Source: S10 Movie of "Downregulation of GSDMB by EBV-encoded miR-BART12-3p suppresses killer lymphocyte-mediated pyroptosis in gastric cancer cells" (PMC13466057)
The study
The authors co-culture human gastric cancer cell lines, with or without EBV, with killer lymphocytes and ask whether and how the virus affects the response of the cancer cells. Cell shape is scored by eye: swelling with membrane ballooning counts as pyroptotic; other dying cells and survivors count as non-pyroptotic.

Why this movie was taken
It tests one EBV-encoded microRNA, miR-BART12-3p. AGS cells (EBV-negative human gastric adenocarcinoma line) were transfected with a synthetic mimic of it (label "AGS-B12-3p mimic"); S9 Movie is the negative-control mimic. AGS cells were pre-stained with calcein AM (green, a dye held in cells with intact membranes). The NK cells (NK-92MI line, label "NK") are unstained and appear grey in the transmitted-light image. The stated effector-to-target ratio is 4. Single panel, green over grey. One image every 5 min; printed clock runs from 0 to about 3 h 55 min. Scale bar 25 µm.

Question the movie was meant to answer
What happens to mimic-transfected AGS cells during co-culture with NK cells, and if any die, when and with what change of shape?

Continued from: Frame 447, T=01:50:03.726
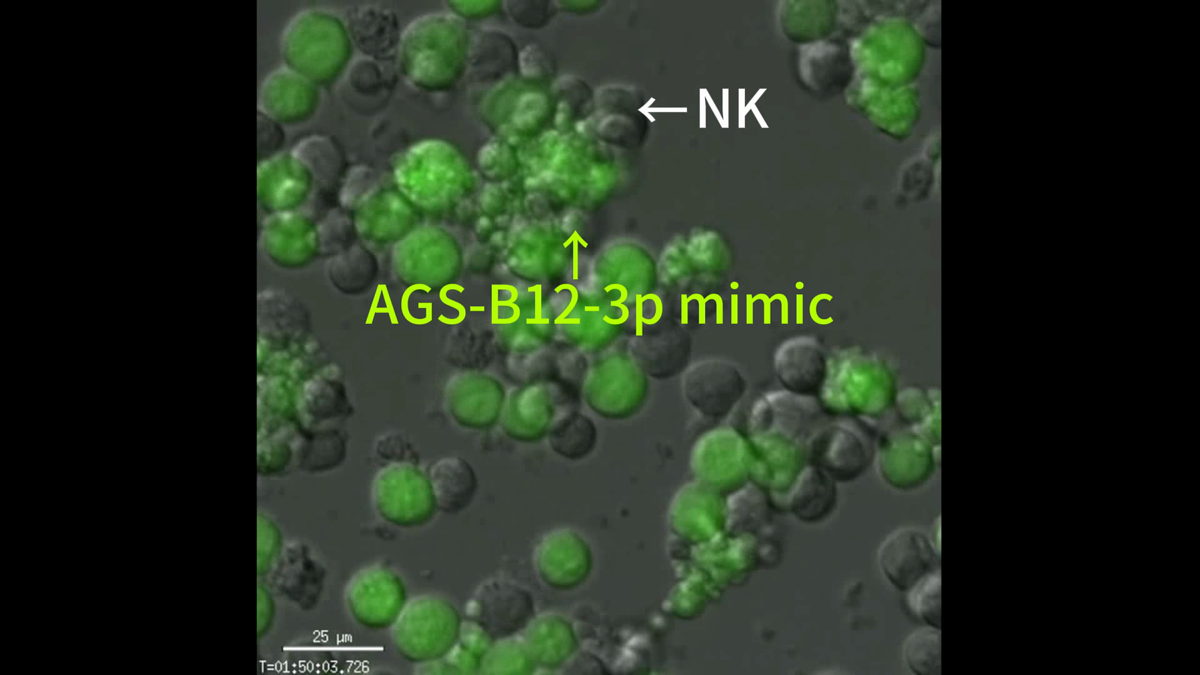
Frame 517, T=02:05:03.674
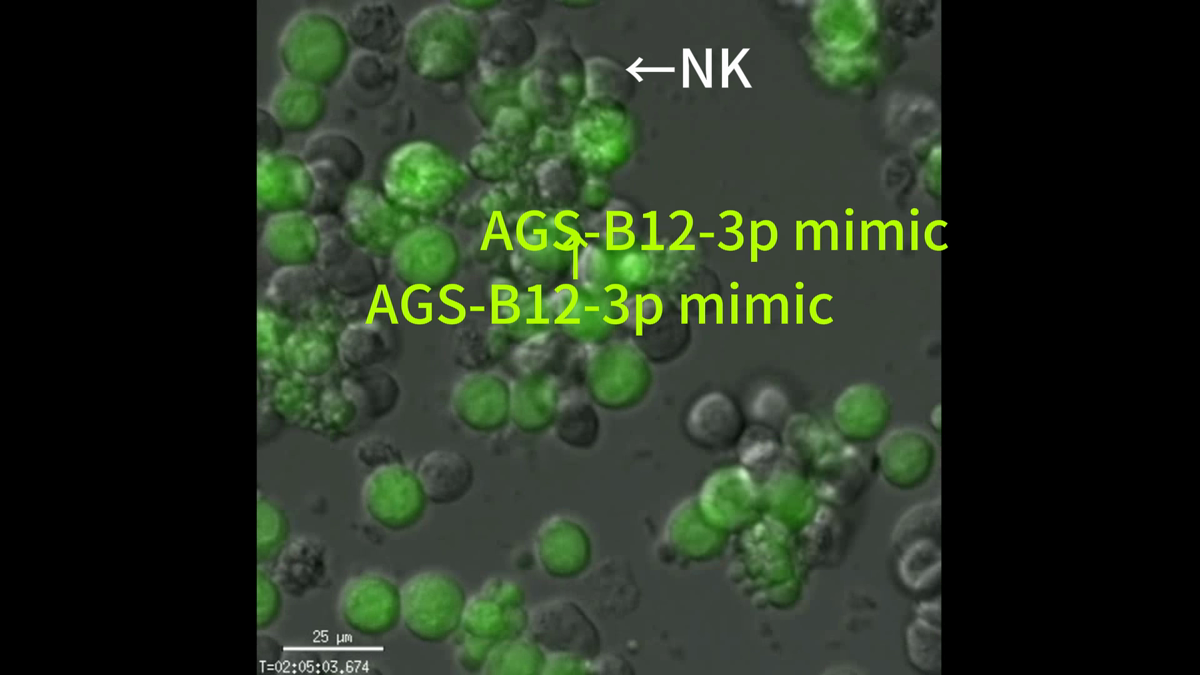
The labelled AGS cell has moved from fragmentation to compaction. A smooth, dye-filled lobe bulges from its side at 115-120 min, but by 125 min there is a compact, bright granular ball, with one small lobe left below. The bulge holds calcein, which a pyroptotic balloon can also do for a time, so dye retention alone does not decide its nature. It does not grow to envelop the cell, however, and the ball is about 15 µm across against about 20 µm before death, so a large bleb on a shrunken remnant is more likely. Sealed fragments that still adhere to one another would gather this way, as the first dying cell's did. The lower pair's debris also draws back together by 115 min, so its trail was probably elastic.

The right-hand cell of the round pair spreads into fine lobes and dims to a little over half its blebbing-stage signal by 125 min; some lobes may be leaking, but spreading out of focus could contribute. Its partner concentrates calcein into a bright patch beside an unstained cell, possibly early injury, though overlap could explain it.

Killing continues: an AGS cell below the first becomes lobed by 115 min. In the lower-right cluster, an unstained cell turns knobbly by 120 min, perhaps a dying NK cell.

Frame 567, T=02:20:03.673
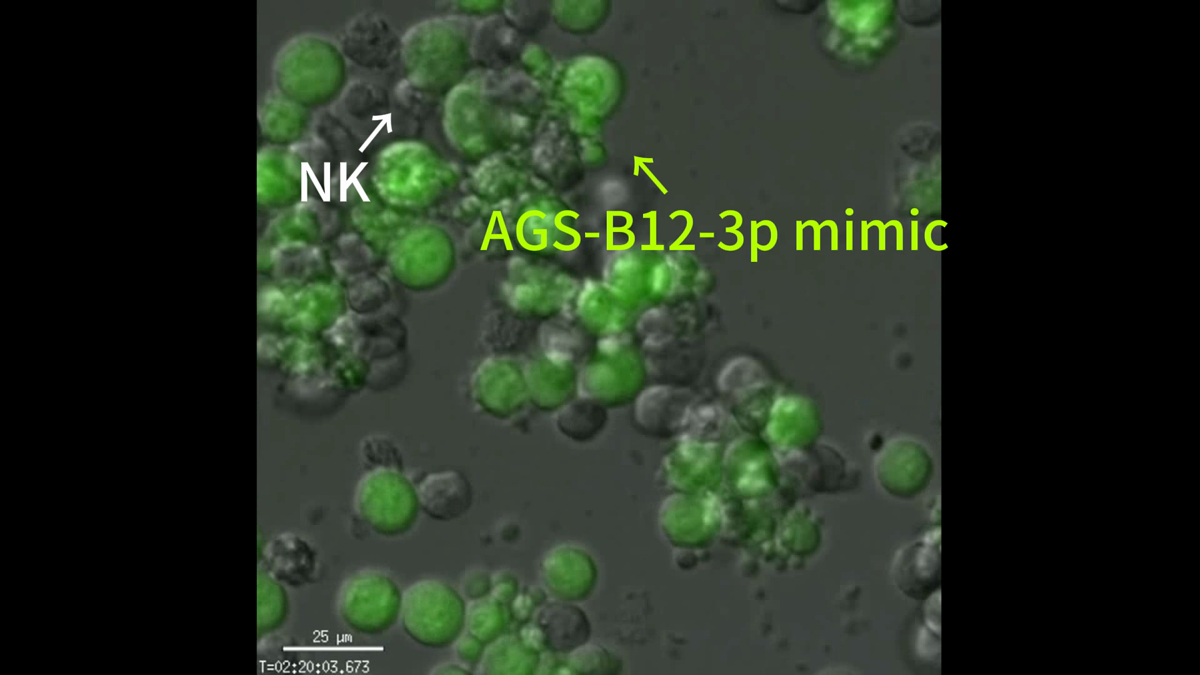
Killing of the AGS cells continues as neighbours gather into shared NK–AGS clumps, and one AGS cell now departs from the contraction pattern. The pale, spread AGS cell above the second dying cell's debris, attached and dim since early in the recording, exchanges its tapered outline for a smooth, broad dome by 135 min and keeps it at 140 min. It is about 17 µm across and shows no blebs of its own. Water entry through gasdermin or perforin pores could round it this way, but so could detachment; it still holds most of its remaining calcein, and neighbours partly hide it, so ballooning remains unproven.

The labelled cell keeps its calcein and becomes smoother, with small lobes trailing alongside, and stays about 15 µm across, well below its size before death. This suggests that blebbing has slowed in a still-sealed remnant, rather than recovery.

At the lower right, NK cells close in on the AGS cluster, and at least one previously smooth target becomes lobed by 135 min. Along the lower edge, a blebbed AGS cell separates into a string of rounded lobes, probably as its cortex fails. Grainy unstained cells persist, possibly dying NK cells, while other stained AGS cells remain smooth.

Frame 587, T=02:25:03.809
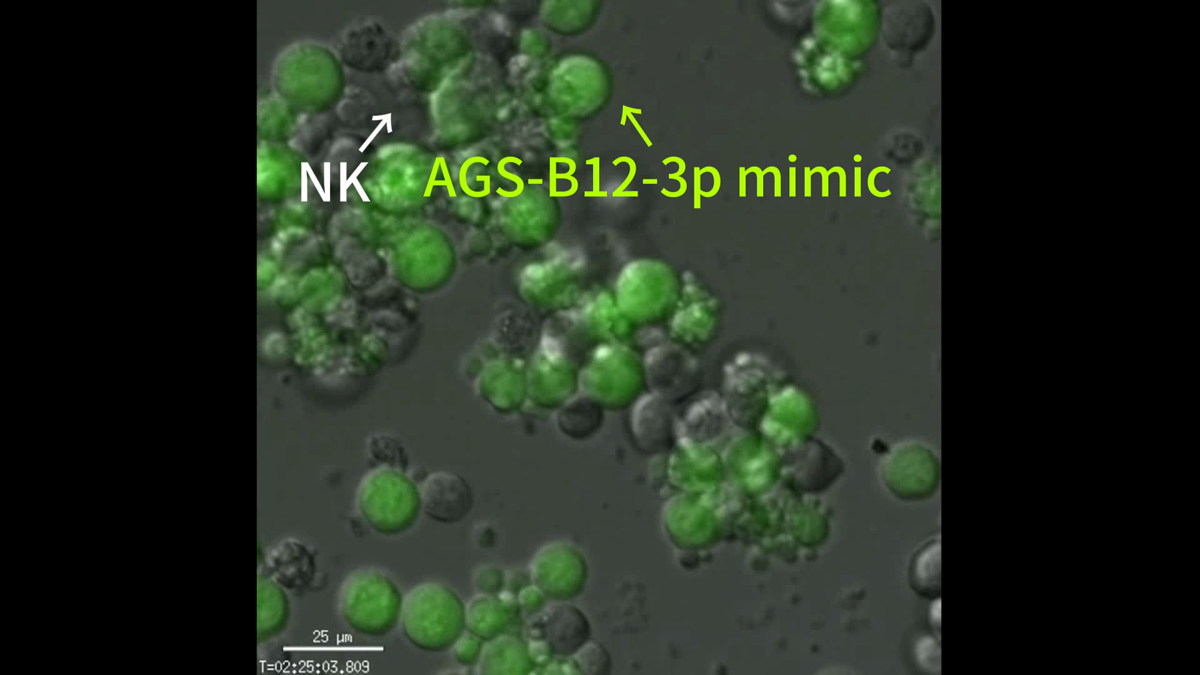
AGS killing continues by fragmentation. In the central cluster, the rounded, bright AGS cell wedged against a larger one becomes an irregular set of lobes that still hold calcein, so its cortex is probably failing before its membrane. The larger cell stays smooth and evenly stained, and the lobed cell on its other side draws into a compact, beaded remnant. The labelled remnant remains round and calcein-bright without obvious enlargement, and it is still sealed long after blebbing began.

The pale AGS cell above the second cell's debris persists as a broad, faint dome, perhaps slightly larger. Water entry through a leaky membrane would fit, but overlapping cells still obscure its outline, so ballooning is unproven.

In the lower-right cluster, a smooth unstained cell gives way to a knobbly one. It may be a dying NK cell, or dye-depleted AGS debris exposed by movement. Beside it, a stained AGS cell gains a granular margin, possibly early blebbing, and a nearby NK cell becomes pointed, suggesting continued motility.

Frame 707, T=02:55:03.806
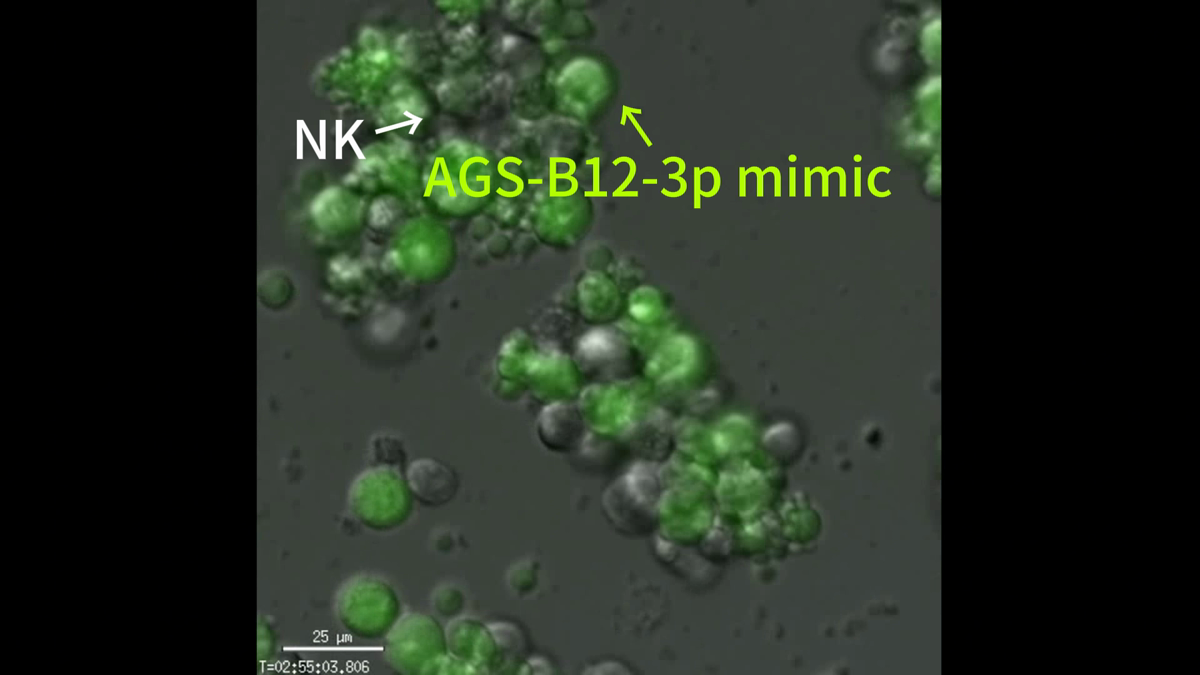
NK cells keep turning smooth AGS targets into sealed fragments, and the pale exception now loses its dye. The smooth AGS cell near the labelled NK group and another at the right edge both become lobed by 155 min. In the central cluster, two round cells at its left end also become lobed by 155-160 min, and the lower round cell follows by 170-175 min. All keep much of their calcein, so the cortex fails before the membrane, as in apoptosis.

The broad, pale AGS cell above the second cell's debris loses nearly half its remaining calcein between 145 and 155 min, then cannot be told from unstained neighbours. It never visibly blebbed or fragmented first, so primary lysis through gasdermin or perforin pores fits better than secondary lysis, although its outline was too obscured to prove ballooning. The AGS cell above it also fades and coarsens without clear blebs until 165 min, another possible leak.

The labelled remnant stays bright and about 15 µm across. The central and lower-right groups pack into one clump, probably through NK–target adhesion. An NK cell beside it elongates, then rounds, so some effectors remain active. The isolated AGS cell at the lower left stays smooth and stained despite steady contact with an unstained cell, probably NK, so contact alone still does not predict death.

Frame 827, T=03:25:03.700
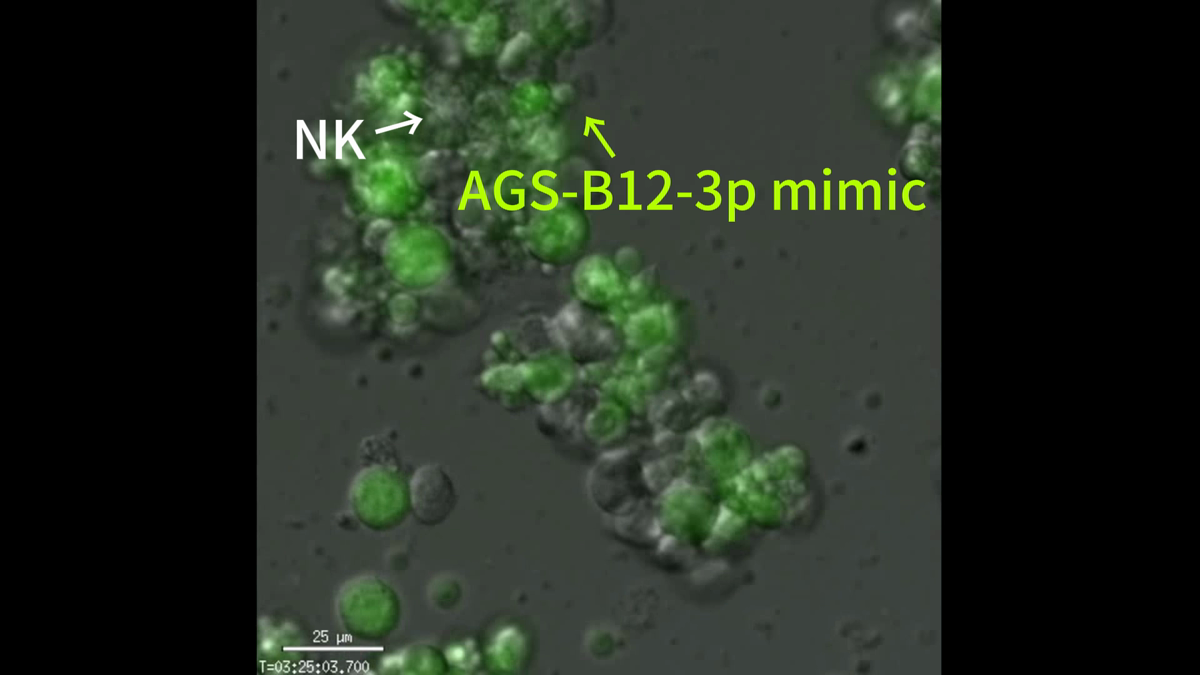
The labelled AGS remnant is lost as a round body, but whether it bursts is not shown. It stays about 15 µm across through 185 min while its edge blurs, so the shifting clump is probably carrying it out of focus. At 190 min only a broad, pale haze marks its place, and by 195-205 min a small bright lobe, dim granules and small blebs remain there. Water entry through a failing membrane would fit, but rotation behind other debris would also hide it. Because blebbing came about 100 minutes earlier, any lysis now would more likely be secondary than primary pyroptosis.

Killing also continues. In the central cluster, the larger AGS cell that was smooth at 175 min gives way to smaller, rounded lobes by 185 min that keep calcein, though they are partly out of focus. By 190 min the smooth AGS cells along the lower edge have given way to lobes that mostly keep calcein. A large granular body is prominent in the left cluster from 195 min; its onset was hidden, and it may be the first dying cell's remains, so it is not clearly a new death.

Several AGS cells remain smooth and stained, including one just below that body and the lower-left cell still touching its unstained, probable NK partner.

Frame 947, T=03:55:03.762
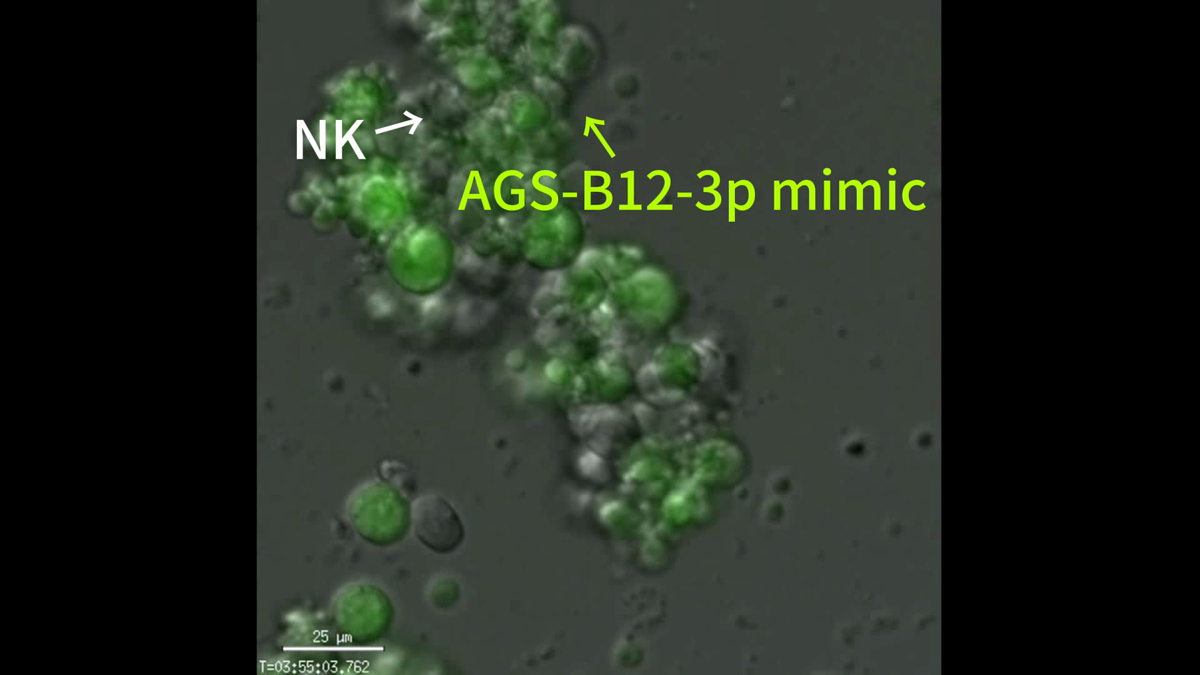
The AGS population ends mostly as packed, fragmented remains, with a few intact survivors, and contraction and blebbing remain the main visible route of death. In the lower-right clump, two rounded AGS cells keep their outlines until about 215 min. One then merges into lobed, dimmer remains, while the other turns granular but keeps a rounded outline at 235 min. NK–target and fragment adhesion probably draws this clump tighter and into contact with the left group. A smooth, calcein-rich sphere becomes prominent at its upper end and persists, where the larger central AGS cell had broken into lobes. It is about 13-14 µm across, no larger than that cell before death, so a re-rounded remnant or large bleb is more likely than a swollen cell, though a balloon arising from part of the cell cannot be excluded.

Near the label, a round fragment about 10 µm across is brightest at about 215 min and dims moderately by 235 min but remains stained, so its membrane has not clearly failed.

Both isolated lower-left AGS cells stay smooth and stained, one despite NK contact, and another smooth AGS cell survives packed inside the left clump. This movie therefore favours non-pyroptotic death; attributing that to miR-BART12-3p requires the control mimic.

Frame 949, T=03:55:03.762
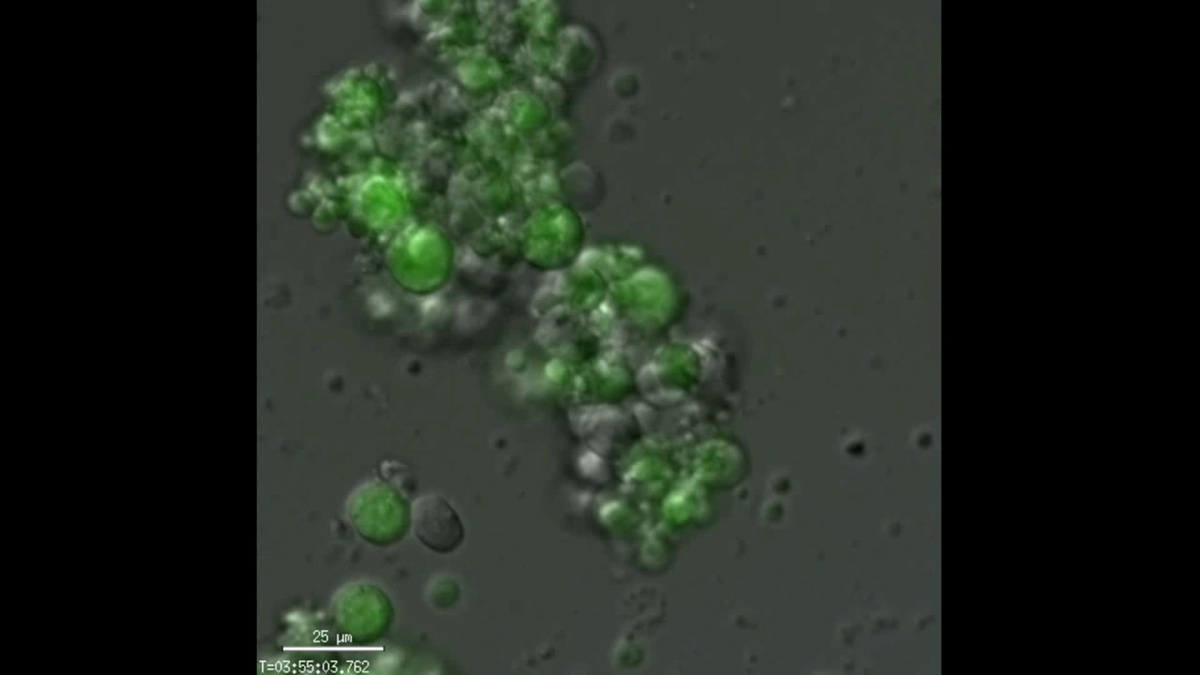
The cells do not change here: the clock still reads 3 h 55 min, and only the written labels have gone, so this is the same biological moment seen more fully. Under the labels, AGS remains form a continuous mass of small lobes, many still holding calcein, with unstained cells packed among them. This supports the earlier reading that most fragments sealed before their membranes failed.

One smooth, round, almost dye-free body is now fully visible at the clump's edge, near where the labelled AGS cell broke down. It is about 11 µm across, smaller than the intact AGS cells at the lower left, so it is not an obviously ballooned cell. It could be an NK cell or an emptied AGS fragment, and a single time point cannot decide. The smooth, stained AGS cells at the lower left and the one inside the left clump are unchanged, so the balance still favours non-pyroptotic death, with the miR-BART12-3p effect untested without the control.

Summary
NK-92MI cells crawl onto AGS cells and adhere, and many AGS cells die one by one. In other systems, granzymes delivered through perforin activate caspases in the target. Delivery is not visible here, but the deaths fit that route.

From 0 to 20 min, most AGS cells kept calcein while spindle-shaped ones shortened and rounded. An AGS cell at the left edge was already a cluster of sealed lobes by 15 min. The first death followed from its onset began at 25-30 min: a cell contracted, blebbed and by 40 min was in lobes. A neighbour followed at 45-50 min, and killing spread after 65 min. The labelled cell stayed smooth through at least 85 min of NK contact, then blebbed at 90 min and was in lobes by 110 min. By 140 min its remnant was round, smooth and bright, about 15 µm across against 20 µm before death; at 185-195 min it blurred and was lost as a round body, by breakdown or by moving out of view. From about 140 min, NK cells, fragments and intact targets packed together. By 235 min most AGS material was in adherent, fragmented masses, with a few smooth, stained cells remaining.

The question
Largely answered. Many mimic-transfected AGS cells die, from about 15 min until near the end. Most visible deaths begin with contraction and blebbing, then fragmentation into calcein-holding lobes, which is non-pyroptotic by the authors' scoring and resembles apoptosis. The 40 and 90 min frames show this best; 235 min shows fragments and survivors.

The control-mimic movie (S9) looks different. Many AGS cells turn into dim, granular ghosts without breaking into lobes, often between one image and the next from 5 min on, and smooth, calcein-filled balloons swell beside others from about 75 min. By 180 min almost none is bright. Untransfected AGS cells (S1) also balloon and drain. The contrast supports a shift away from pyroptosis with miR-BART12-3p, but these are single fields with different cell arrangements and display settings. The movie does not name the target; one candidate is gasdermin B, whose exon 6-containing forms kill by pyroptosis when cleaved by granzyme A (PMC10154425).

Exceptions remain. A pale, flat AGS cell domed up at 135 min and lost dye by 155 min without ever fragmenting, the best lytic candidate. A small upper-right cell lost calcein from 20 to 50 min without blebbing. Balloons can hold calcein, so the smooth labelled remnant could include one, although it never exceeded the parent cell. Caspase activity was not measured.

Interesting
1. One lower-left AGS cell stays smooth and stained beside an apparently persistent unstained partner to 235 min, whereas others die after shorter contact and the labelled cell dies only after at least 85 min. Cytotoxic T cells can kill solid-tumour cells by adding up sublethal hits (PMC8410835); target resistance, uneven mimic uptake or an inactive NK cell are alternatives. I am confident of the survival, less of the partner's identity. Label NK cells and mimic, and image degranulation and a granzyme B reporter.

2. The labelled remnant keeps calcein for at least 95 min after blebbing, while the second dying cell's lobes dim within about 40 min. Sealed remnants may fail at different rates, through secondary lysis or late gasdermin cleavage. Confidence is moderate, as crowding complicates tracking. Add propidium iodide and a caspase-3 reporter, and compare gasdermin-knockout AGS cells.

3. A round unstained cell, probably NK, becomes faintly calcein-positive between 15 and 20 min while the AGS cell it touches loses about a fifth of its signal. Junctional transfer, membrane nibbling or uptake of leaked dye could explain it. I am confident of the step, less of the source. Label NK membranes and block gap junctions.

4. Scattered cells and debris become compact clumps after about 140 min. NK adhesion and crawling, or sticky DNA and membranes from dead cells, could gather them. I am confident of the clumping, not its cause; convection may help. Test with DNase, integrin blockade and AGS cells killed without NK cells.

